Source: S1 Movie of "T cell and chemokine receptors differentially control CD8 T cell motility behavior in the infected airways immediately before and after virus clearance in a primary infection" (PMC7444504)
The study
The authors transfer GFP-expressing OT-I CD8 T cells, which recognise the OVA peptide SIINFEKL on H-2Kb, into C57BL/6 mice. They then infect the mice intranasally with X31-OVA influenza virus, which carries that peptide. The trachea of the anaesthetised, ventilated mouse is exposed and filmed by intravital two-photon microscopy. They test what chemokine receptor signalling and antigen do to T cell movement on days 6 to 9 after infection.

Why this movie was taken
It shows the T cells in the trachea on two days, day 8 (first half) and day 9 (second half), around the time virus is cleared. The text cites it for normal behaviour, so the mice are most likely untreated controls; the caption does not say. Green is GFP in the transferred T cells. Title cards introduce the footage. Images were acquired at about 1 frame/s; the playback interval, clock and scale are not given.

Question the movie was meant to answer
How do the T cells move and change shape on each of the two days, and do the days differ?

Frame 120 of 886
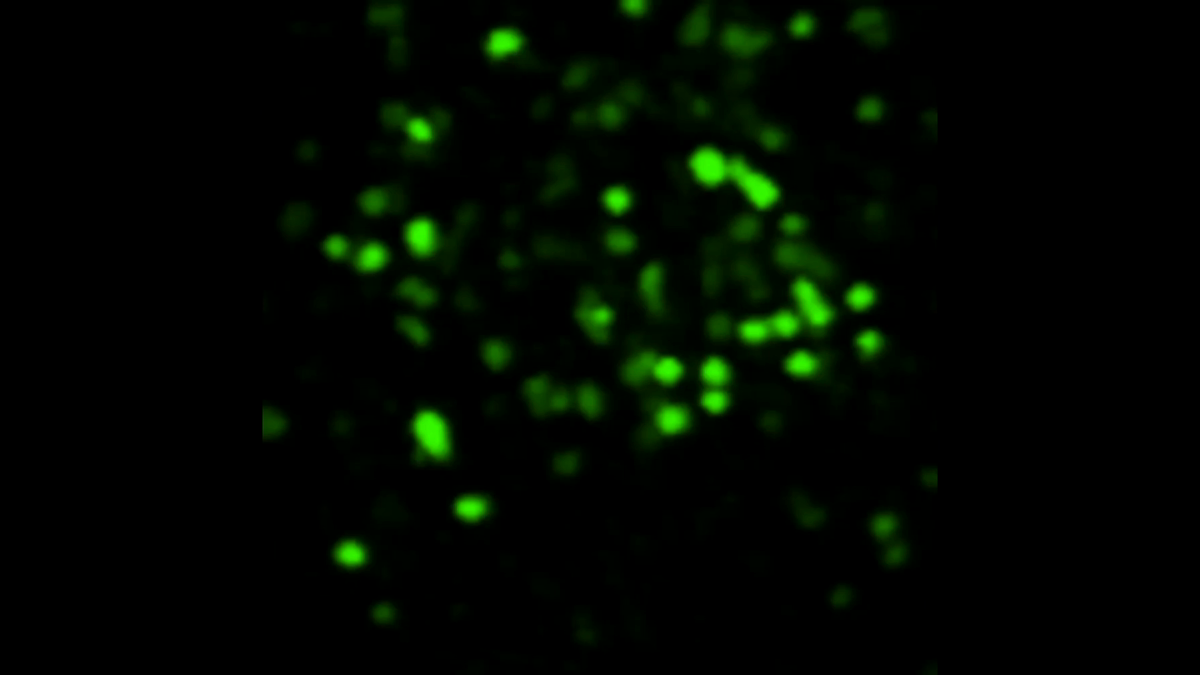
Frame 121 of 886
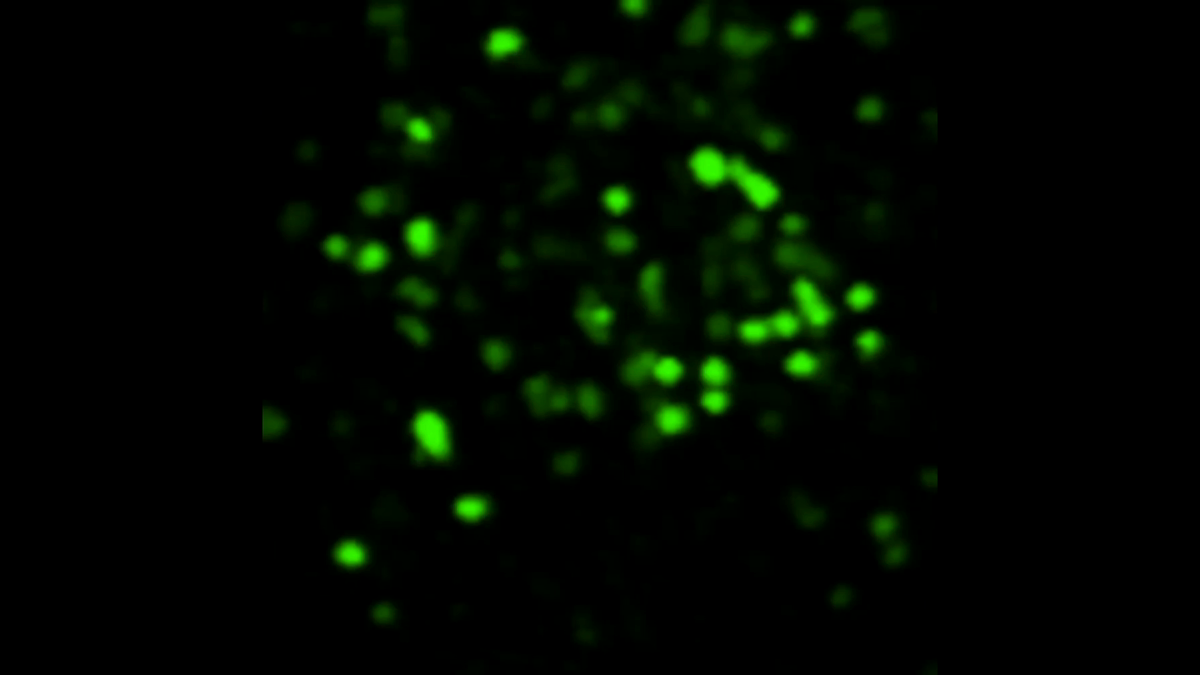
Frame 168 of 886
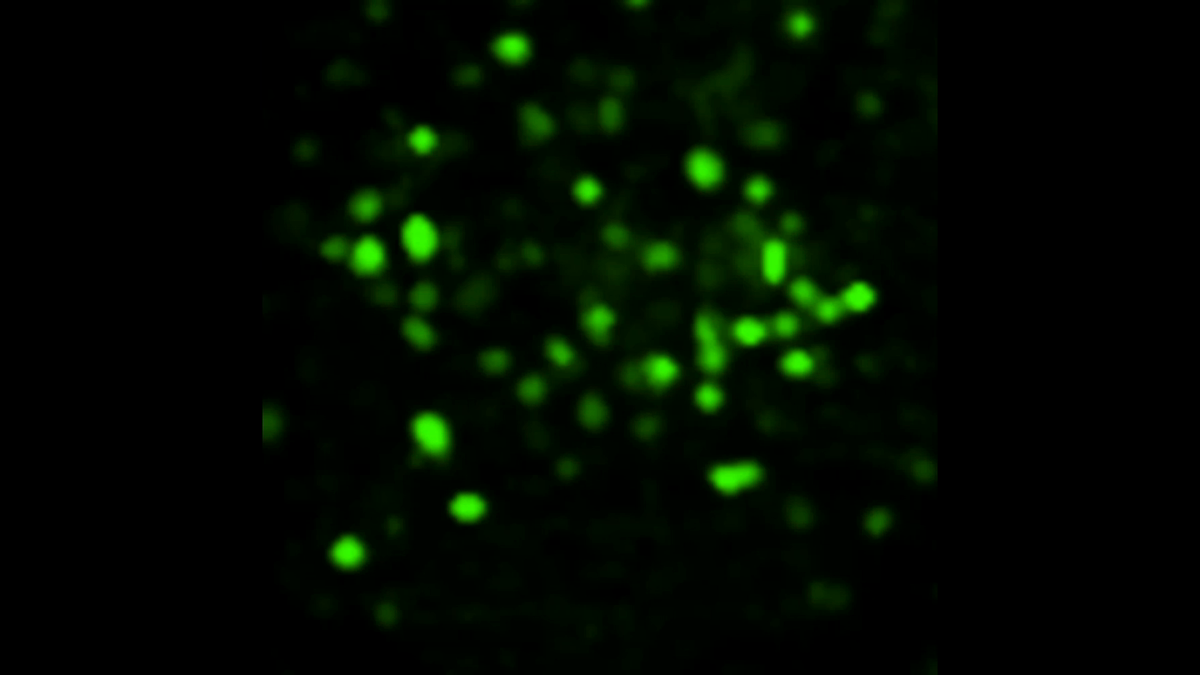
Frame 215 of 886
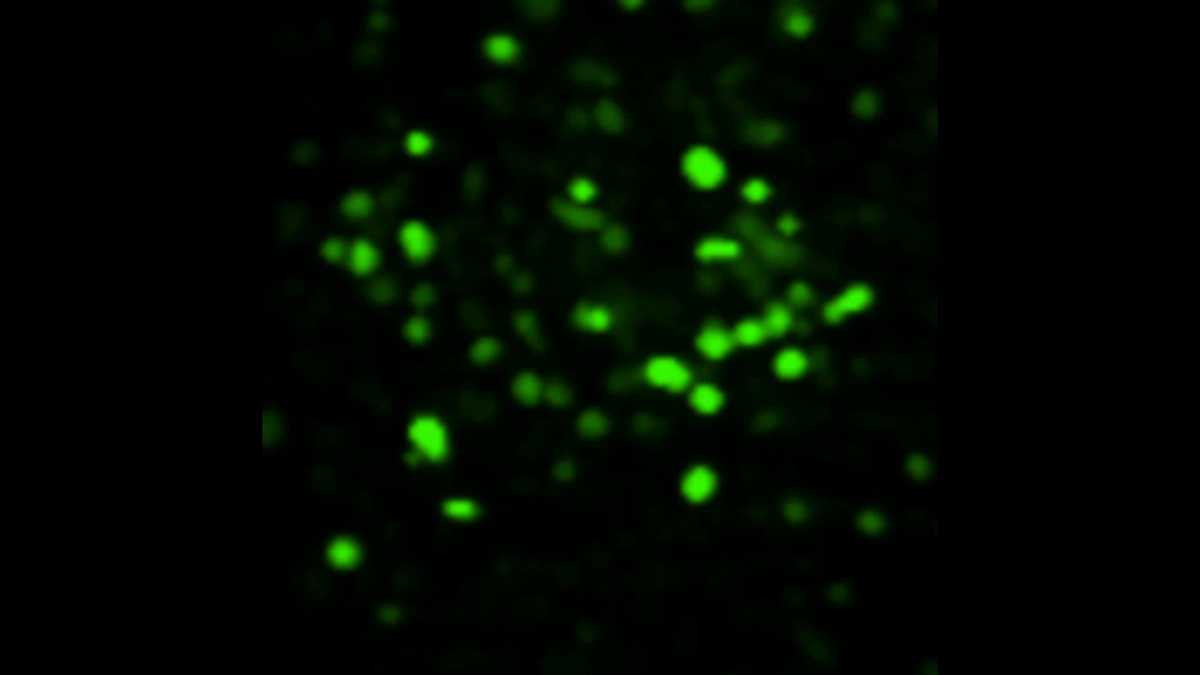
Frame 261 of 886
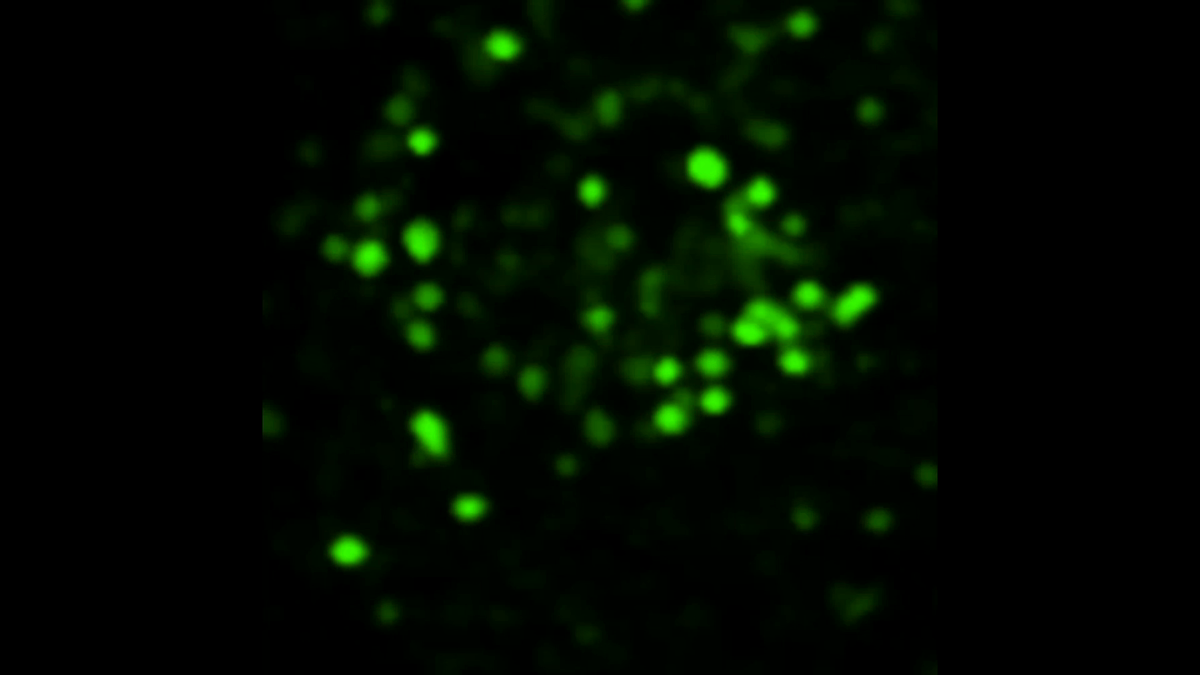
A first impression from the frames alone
A second OT-I cell appears to reuse the holding site and exit path of an earlier one. Seen: a bright cell holds beside the lower cell of the compact pair, stretches along it (152), exits (162) and rests beyond (173 onward). Later a dimmer body emerges at the lower pair cell (225), is compact almost where the first cell had held (repeat, 355), flattens or stretches (361, 236), and by 246/372 lies within about half a cell width of the point the first cell crossed at 162, next to the resting cell. Inference: a reusable gap, a fibre or vessel edge, or a cue left by the first cell could channel successive cells out of the crowd. The notes describe both departures but do not link them. There are only two cells, and the second may lie deeper, so chance overlap in projection is possible.

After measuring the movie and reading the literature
Two T cells leave crowd by overlapping ways
In a flu-infected mouse windpipe, two T cells left a crowd by nearly the same way, which could be chance. On the next day, cells at spots that had emptied and refilled tended to lie along the same local line, though whether those were different cells is mostly unresolved.

By day 8 of influenza infection most virus-specific CD8 T cells in the trachea have stopped in a crowd. The first reader saw a second cell leave that crowd by the exit an earlier cell had used. The test this needs, overlap beyond chance, came out against it: turning the second path about the stationary cell gives overlap as good in 16% of outward directions. The overlap itself is real. The first cell holds beside the lower of two stationary cells, stretches along it, crosses a gap and rests beyond. About sixteen images later a dimmer cell emerges at the same stationary cell, and all six of its positions lie within 11 pixels, about a third of a cell width, of the first cell's path. The shared holding site is overstated: the second cell pauses half a cell away, for one image. It dims as it goes and may be deeper. The 'repeat' is looped footage. This is one pair of cells, and its cause is untested.

I then asked whether the tissue holds routes. Day 8 has too few separate sites. On day 9, where cells are faster, elongated bodies that came to a spot after it had emptied tended to lie along the earlier line: 146 of 235 pairs within 30 degrees, 78 expected, and 27 of 29 well-sampled sites positive. Displacing one set of bodies removes this (0.02 +/- 0.08 against 0.44). So local alignment at revisited spots is seen, in one field.

Whether different cells share those lines is not shown. Tracking left 186 to 220 of the 235 pairs unresolved. With the looser linking limit, 19 pairs belonged to different cells and 16 of them were aligned; with the stricter limit there was one, and it was not aligned. Neighbours in the same image, certainly distinct, showed no alignment, one of 71 reflection controls exceeded the real value, and tracked steps agreed only weakly. Much of the arc I viewed image by image is a small group shifting in place, which fits the paper's own account of cells extending and retracting with little travel.

The source paper, all four figures included, reports no shared paths. The nearest known result is in inflamed lung, where distinct CD8 T cells followed very similar paths at different times, often along vessels. What is left as new is modest: one candidate case in influenza-infected trachea, and a hint of lanes on day 9. Three-dimensional tracks with vessel dye and second harmonic signal would decide it.

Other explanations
1. Chance overlap in projection of two cells leaving one crowded edge into the only open sector. About 40% for the pair. For: 16% of outward rotations overlap as well; B dims as it goes. Against: both touch the same lower pair cell.
2. A cue left by cell A (chemokine, matrix remodelling). About 5%. For: time order. Against: B does not follow A to its end. Day 9 steps show no shared sense (-0.02), which weakens a one-way trail there but does not test day 8.
3. Attraction to the stationary lower pair cell or to resting A. About 10%. For: A and B both contact the pair cell and B ends beside A. Against: one instance.
4. For day 9, the same cell extending, retracting and returning, as the paper describes. About 45% as the main cause. For: confinement; same-track pairs also align (0.46-0.61); most identities unresolved. Against: aligned pairs differing >1.7-fold in brightness, though depth changes brightness too; the 19 coexisting-track pairs at the looser linking limit.
5. Artefact. Loops removed; day 8 drift corrected; day 9 drift small between images but summing to about 14 and 8 px and not corrected, which should blur alignment rather than make it. Frame brightness on day 9 stays within 17.0-21.8, so global focus flicker does not explain emptied spots; local axial movement is not excluded.

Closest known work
Nearest: PMC5647329 (opened by passages). In LPS-inflamed lung, distinct CD8 T cells 'tended to move along very similar paths, even when they traversed the space at distinct time-periods', often aligned with vessels. Same: successive CD8 T cells on similar paths in inflamed respiratory tissue. Differs: lung, labelled vessels, tracked identities. Left as new here: one candidate instance at the edge of an arrested crowd in influenza-infected trachea, and local alignment at revisited spots in one day 9 field; no new mechanism.
PMC5028057 (opened by passages), same lab, trachea: CD8 cells close to vessels, velocity rise on day 9; no path reuse in the passages returned.
PMC5063845 (review, opened by passages): T cells follow fibre networks; neutrophil CXCL12 trails guide CD8 cells in influenza.
PMC4809646 (neutrophil trails): could not be opened.
PMC7237890 (abstract only): perivascular T cell pathways in spleen.

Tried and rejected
Rotation test of the A/B pair: not significant. Day 8 orientation test: 14 pairs, 0.77, but seven pairs are one spot at the top image edge, only five sites, and displaced controls scatter by 0.3 with a maximum of 0.86; rejected as evidence. Of those 14, one pair (t8, t24) is the A/B site itself (0.92), with both bodies partly merged with the pair cell. Day 8 steps: 11 pairs, p 0.07; 30 pairs at 25 px, p 0.24. Day 8 brightness-differing pairs: 0. Day 9 same-frame neighbours (30-55 px): 36 pairs, 0.08 against 0.01 +/- 0.12, no alignment between cells certain to be distinct at that spacing. Single flip controls on day 9: 0.15 and 0.31; extended to 71 reflections, 0.07 +/- 0.14, one above the real value. Identity test run on checking: mostly unresolved and dependent on linking limit. Looped 'repeat' frames rejected.

